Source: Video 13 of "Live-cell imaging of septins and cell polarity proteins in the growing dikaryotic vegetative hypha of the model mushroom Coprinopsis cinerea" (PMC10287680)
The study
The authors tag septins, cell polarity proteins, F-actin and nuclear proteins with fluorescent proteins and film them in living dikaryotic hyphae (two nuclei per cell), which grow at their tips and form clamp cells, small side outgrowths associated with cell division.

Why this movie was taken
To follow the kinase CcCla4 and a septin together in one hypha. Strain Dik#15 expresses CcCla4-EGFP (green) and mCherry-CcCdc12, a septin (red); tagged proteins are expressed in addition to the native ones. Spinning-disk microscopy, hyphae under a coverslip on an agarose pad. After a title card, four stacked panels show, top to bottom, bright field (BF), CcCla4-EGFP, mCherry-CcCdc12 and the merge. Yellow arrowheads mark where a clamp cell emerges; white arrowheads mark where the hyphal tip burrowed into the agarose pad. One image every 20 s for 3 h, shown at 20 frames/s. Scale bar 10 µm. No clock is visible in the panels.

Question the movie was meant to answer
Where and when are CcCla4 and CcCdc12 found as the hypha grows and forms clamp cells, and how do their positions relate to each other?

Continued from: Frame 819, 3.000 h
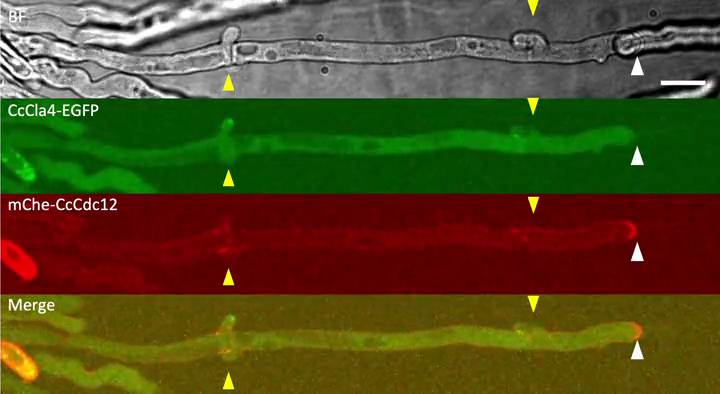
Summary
This dikaryotic hypha grows at its tip and twice runs one sequence: paired nuclei, clamp, probable mitosis, septum. At the start two zones excluding both proteins, probably nuclei, already lay end to end at the rear site. CcCla4 marked the adjacent flank from about 0.06 h and peaked near 0.27 h as a small bulge formed. The zones vanished near 0.29 h, and from about 0.38 h small ovals ran away from the clamp, two tipward and a fainter one rearward. CcCdc12 formed a transverse band by about 0.55 h, a septum-like cross-line showed from about 0.60 h, and CcCla4 returned just behind it until about 0.97 h. The two tipward ovals then travelled with the growing tip and met by about 1.60 h. CcCla4 appeared beside them by 1.72 h, and a clamp swelled and hooked backward. The zones vanished near 2.37 h, ovals separated from 2.50 h, and a CcCdc12 band with renewed CcCla4 followed by 2.66 h. A faint cross-line showed by 3.0 h. Meanwhile the tip grew on inside the agarose and vacuoles filled the cell behind the rear septum. Late on, a bud emerged from that subapical cell, at the septum and opposite the old clamp.

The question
The movie answers this largely for clamps and septa. CcCla4 is mostly cytoplasmic but concentrates on growing surfaces: the emerging clamp, the later clamp–subapical contact region and the new bud. CcCdc12 lines the cortex, clamp neck and septal band. The two are therefore adjacent, with limited overlap (2.267 h; bud at 3.000 h). In clamp emergence the kinase focus is seen first: clearly at the second clamp (1.72 h against about 1.95 h for the septin arch), and probably at the rear clamp (0.06 h against a distinct septin streak by 0.176 h, with slight thickening earlier). In septation the order reverses: septin spots come first and CcCla4 returns just behind them (0.50–0.58 h, 2.55–2.64 h). The main tip is poorly answered because it left focus, and fusion is unresolved. At 0.462 and 2.274 h, septin was probably not exposed.

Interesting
The probable nuclei pair before CcCla4 marks the adjacent flank (1.60–1.72 h; already paired at the rear site). Nuclei, or a signal travelling with them, may position the clamp. I am sure of the order at the second site and fairly sure these are nuclei, because they vanish for several minutes and return as separating bodies, as labelled nuclei do in Supplementary Videos 9 and 10. Cause is unknown. A nuclear marker with microtubule disruption or nuclear displacement would test it.

Kinase and septin both leave the clamp around the time the nuclei lose their barrier, and septin then returns as a septal ring (0.29–0.55 h, 2.37–2.66 h). Mitosis may switch the polarity machinery from outgrowth to septation. The timing repeats at both clamps; the link is a guess. Blocking mitosis after clamp emergence would test it.

A bud with CcCla4 at its tip and CcCdc12 near its base emerges from the subapical side of the old septum, opposite the clamp (2.70–3.0 h). The septal region may retain a polarity cue, perhaps its lingering septin, or the bud may simply use the last undisplaced cytoplasm. The bud and its compartment are clear; the cue is speculative. Counting branch origins and depleting septin would test it.

Vacuoles enlarge behind the rear septum within about an hour of septation, and later between the clamps, while the cytoplasm left between them is at first as rich in CcCla4 as the apical cell's. Older compartments may be donating cytoplasm to the tip. I am fairly sure of vacuolation, less of its purpose. A vacuole dye, cytoplasmic flow tracking and septal-pore blockage would test it.

